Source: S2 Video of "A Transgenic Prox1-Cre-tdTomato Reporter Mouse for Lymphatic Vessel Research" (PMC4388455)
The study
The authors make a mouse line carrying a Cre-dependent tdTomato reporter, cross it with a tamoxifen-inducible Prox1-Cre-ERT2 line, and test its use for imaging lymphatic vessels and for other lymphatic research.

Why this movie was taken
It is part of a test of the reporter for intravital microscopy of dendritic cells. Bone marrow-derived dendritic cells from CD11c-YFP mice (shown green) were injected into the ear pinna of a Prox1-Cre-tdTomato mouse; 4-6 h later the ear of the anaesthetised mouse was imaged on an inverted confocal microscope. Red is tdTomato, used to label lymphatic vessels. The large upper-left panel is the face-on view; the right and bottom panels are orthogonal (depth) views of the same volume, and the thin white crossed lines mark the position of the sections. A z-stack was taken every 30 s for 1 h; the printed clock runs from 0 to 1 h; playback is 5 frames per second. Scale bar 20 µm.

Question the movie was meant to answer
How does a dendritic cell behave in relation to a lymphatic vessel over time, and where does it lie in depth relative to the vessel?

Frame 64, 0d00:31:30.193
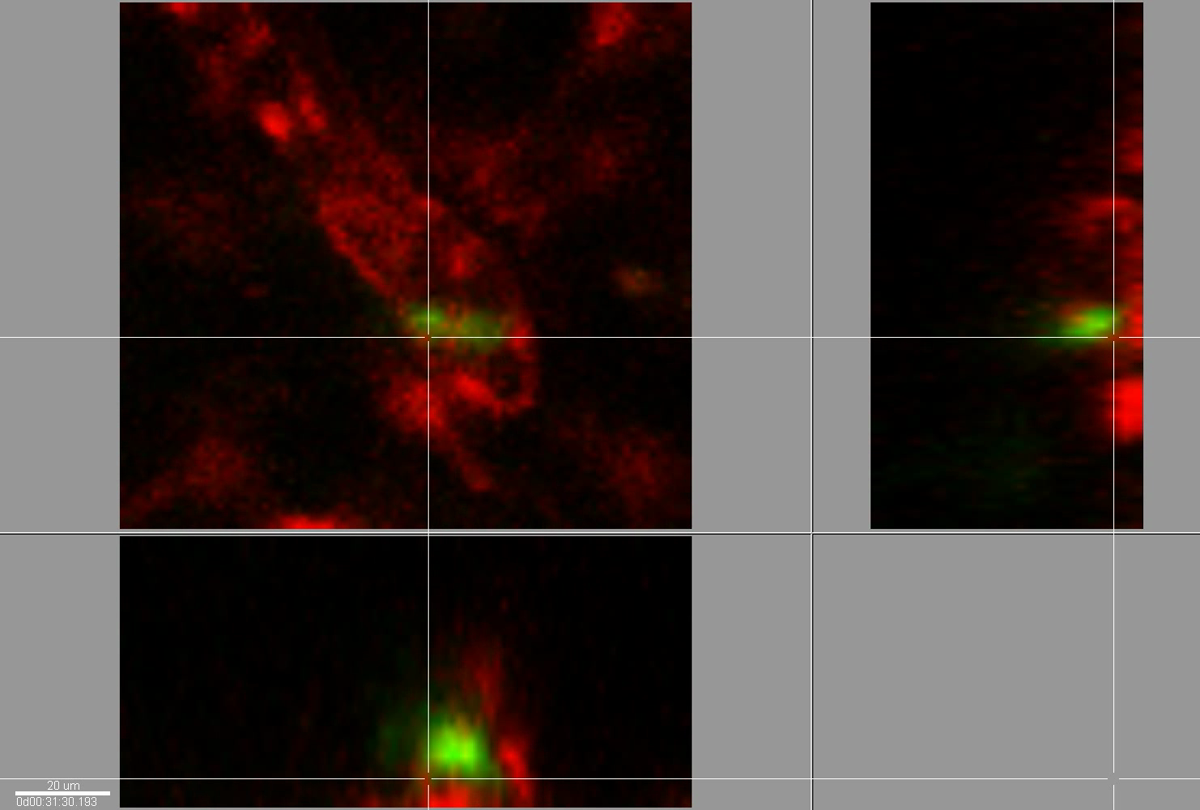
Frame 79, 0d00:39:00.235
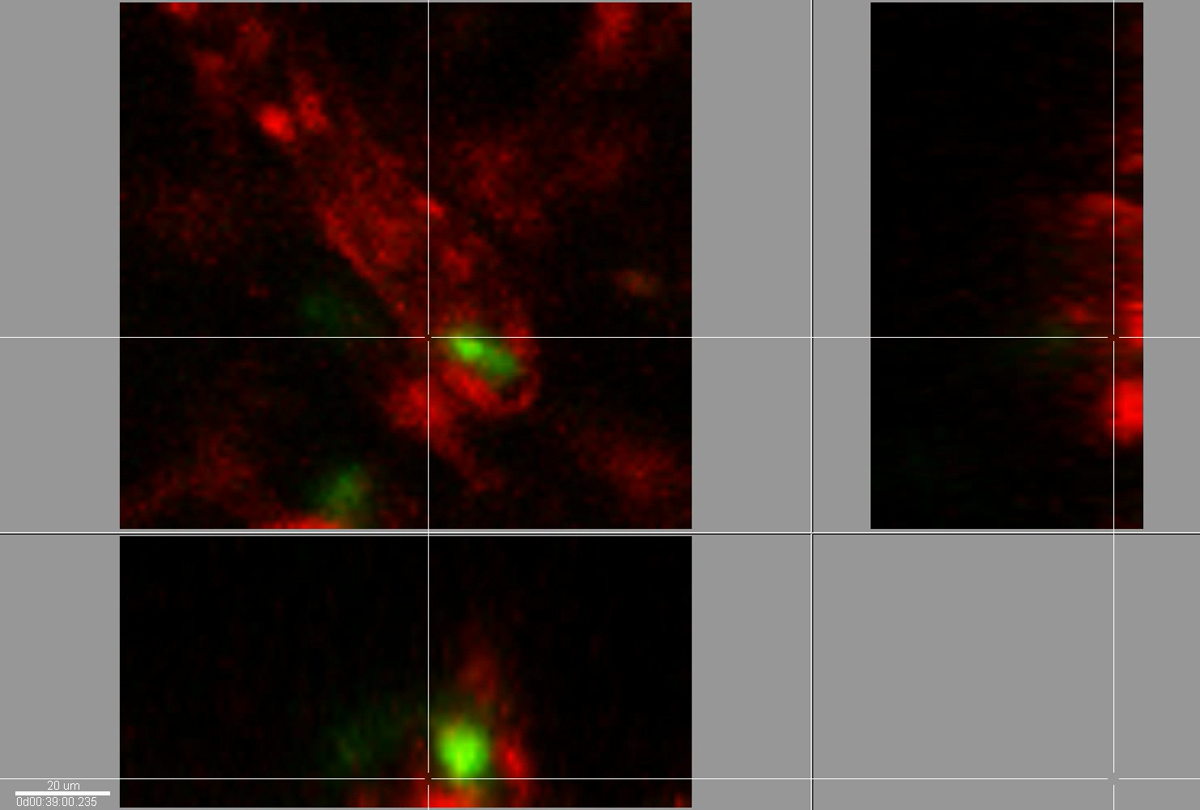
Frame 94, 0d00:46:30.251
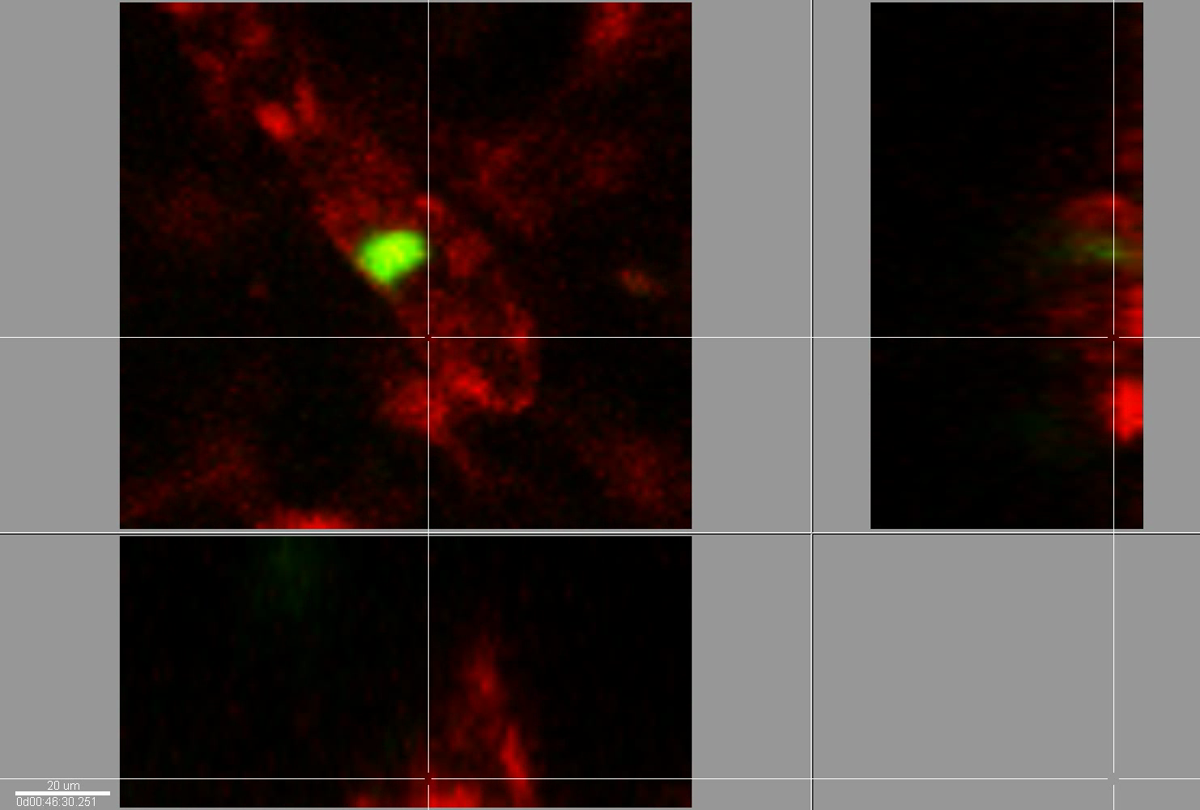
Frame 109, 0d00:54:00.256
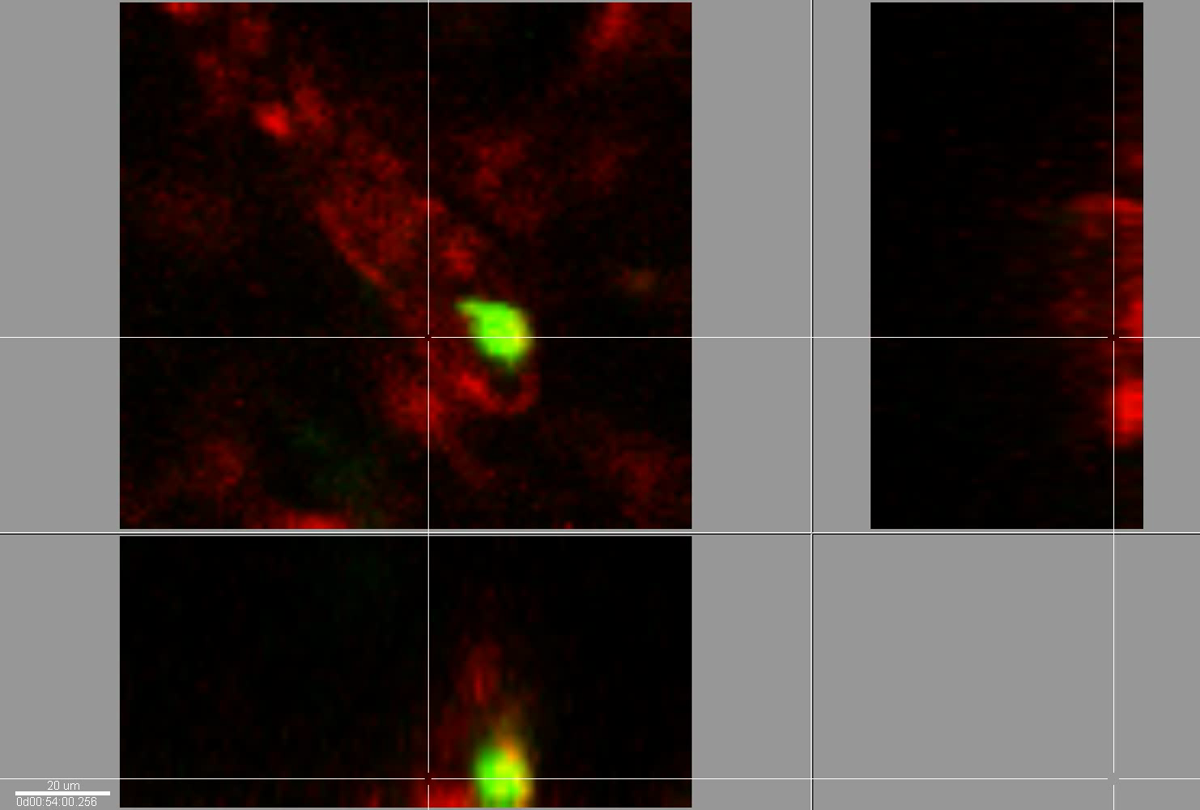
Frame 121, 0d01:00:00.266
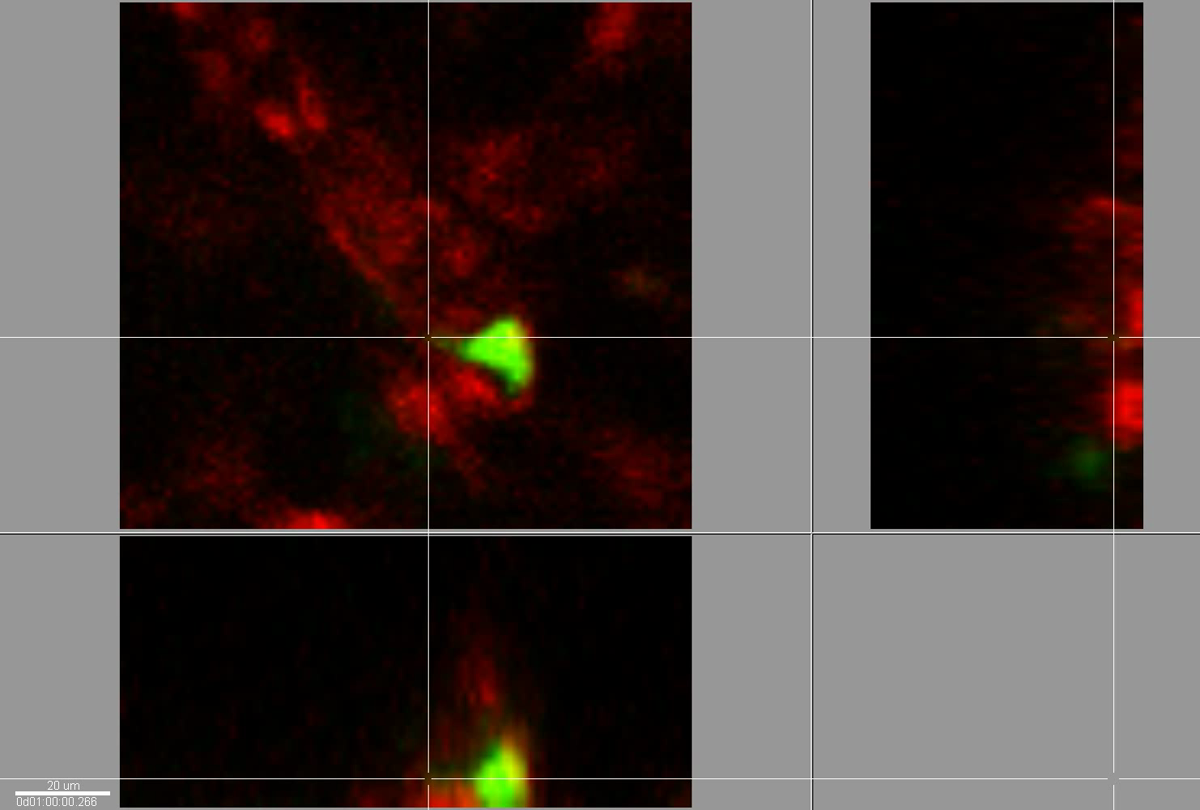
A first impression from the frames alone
The dendritic cell's patrol looks like repeated loops in one rotational sense, about 5-7 min each, rather than a random back-and-forth. Seen: the face-on position of the bright cell runs near margin up-vessel (46.5 min), far wall (49.5), tip and near side (51), up-vessel (53), far wall (54), tip (54.5), near side of tip (56.5), up the near side (58), far wall again (60). Up-vessel, far wall, tip, near margin recur in the same order about twice, with part of a third loop. Known: dendritic cells in lymphatic capillaries are described as crawling semi-randomly with frequent turns. Inference: a persistent crawler in a dead-end pocket could be steered by wall curvature into a circuit, or recirculating fluid or a ring of adhesive or chemokine-rich wall could bias it. With only 2-2.5 circuits this could be chance.

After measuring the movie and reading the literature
Immune cell circles twice inside a lymphatic dead end
In the blind end of a skin lymphatic, one dendritic cell went up and back along nearly the same line, made two wide circuits in the same direction, then reversed; this is too little to show that it prefers one direction of turning.

What could not be tested comes first: only one cell in a blind end was tracked, its depth path could not be recovered, and nothing in the movies reports flow or chemokine. The claim of a preferred turning sense therefore rests on 2 circuits by 1 cell.

Those two circuits are real. After entering the tip of a skin lymphatic, the cell goes up-vessel and back along nearly the same line (frames 86-96). It then makes two clockwise circuits, down the far side, round the tip and up the near side, enclosing 105 and 188 µm2 in 6 and 5 minutes. After frame 116 it comes down the near side and unwinds about half a turn, so the first reader's partial third loop goes the other way. The same cell in the S1 volume view gives the same track (r = 0.997) and loop areas, so the loops are not made by the fixed section plane. Drift is under half a pixel.

Does the shared sense mean anything? Net turning is two turns, with sign-flip p = 0.094, or 0.16 from frame 60 in S1. In simulated persistent walkers confined to a hand-drawn pocket, successive loops agreed in sense in 41-61% of pairs. Against the chance reading, two consecutive loops this large and of the same sense were uncommon: 7-16% of runs if walkers slid along walls, 1-5% if they bounced. With a window chosen after the fact, I judge chance the likelier account, without calling it proven.

Wall-following would make such loops easier, but the measurement went against it: the cell's centroid lay no nearer the outline than random points inside it (3.3 against 2.8 µm). The wall was drawn by eye and the cell nearly spans the pocket's half-width, so this weakens rather than kills the idea. A second cell in another vessel alternated in sense at one threshold and gave two same-sign cycles at a stricter one; its net turning was 0.70 turns, p = 0.79.

The source paper uses this cell for entry, up to 36 minutes, and does not discuss the loops in the passages read; Fig 6B shows other cells' turning tracks without analysis. The nearest paper opened describes dendritic cells patrolling capillaries for hours, only about a fifth of their movement directed downstream. What is left as new is the two-circuit geometry in one cell. Many blind-end cells tracked in 3D would be needed to go further.

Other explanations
1. Wall-following (about 20%, as a possible mechanism within the best explanation). For: sliding walkers loop about 2-20 times more often than bouncing ones, depending on outline; in loop two the cell runs down the far side and up the near side. Against: the tracked centroid is NOT nearer the hand-drawn outline than random points inside it (mean 3.3 against 2.8 µm; 3.9 in loop one, 2.4 in loop two); frames 91-98 and 117-119 do not follow the circuit.
2. Recirculating fluid or a chemokine or adhesive ring fixing a sense (about 8%). For: the two loops, and the low simulated frequency. Against: sense not kept before 96 or after 116; a review gives capillary flow in µm/s as too low to support passive transport. No beads or CCL21 data.
3. Intrinsic cell handedness (about 5%). For: +2.0 turns. Against: p = 0.094; frames 47-85 turn -0.54 turns in the plane, +0.29 for 60-86 in S1; the two signs differ, so there is no consistent early sense.
4. Projection of a 3D path, such as a helix (about 15%, can coexist): unresolved, because depth is visible only when the cell crosses a section line.
5. Drift, section plane or duplicated frames (below 2%): excluded.

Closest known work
PMC8161367 (opened by passages), the nearest: DCs arrest or patrol for many hours in capillaries, semi-directed, with about 20% of movement net downstream. Same: patrol with turning. Left as new: only the two-circuit geometry of one cell in a blind end.
PMC6440485 (opened by passages): DCs and T cells crawl, arrest and cluster in ear-skin capillaries. Same tissue and method; no circuits in the passages returned.
PMC4262208 (opened by passages): confinement makes some Dictyostelium cells persistent in channels while others reverse often. Differs: straight open channels, no loops.
PMC3182054 (intralymphatic DC crawling): could not be opened.
PMC10039078 (not opened, abstract only): collective rotation on spheres; multicellular.

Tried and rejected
Section-plane artefact: rejected by S1. Drift and duplicate frames: rejected. Third loop in the same sense: rejected, it reverses. My earlier preference for wall-following: withdrawn after the wall-distance test. First net-area simulations gave p from below 0.01 to 0.65 depending on the wall rule, so they cannot decide; replaced by cycle counts at three outline sizes. At a stricter turning threshold the second cell gives only two cycles, +53 and +187 µm2, both the same sign; at the finer threshold they alternate, so that cell is weak evidence either way. 3D tracking from the orthogonal panels failed.

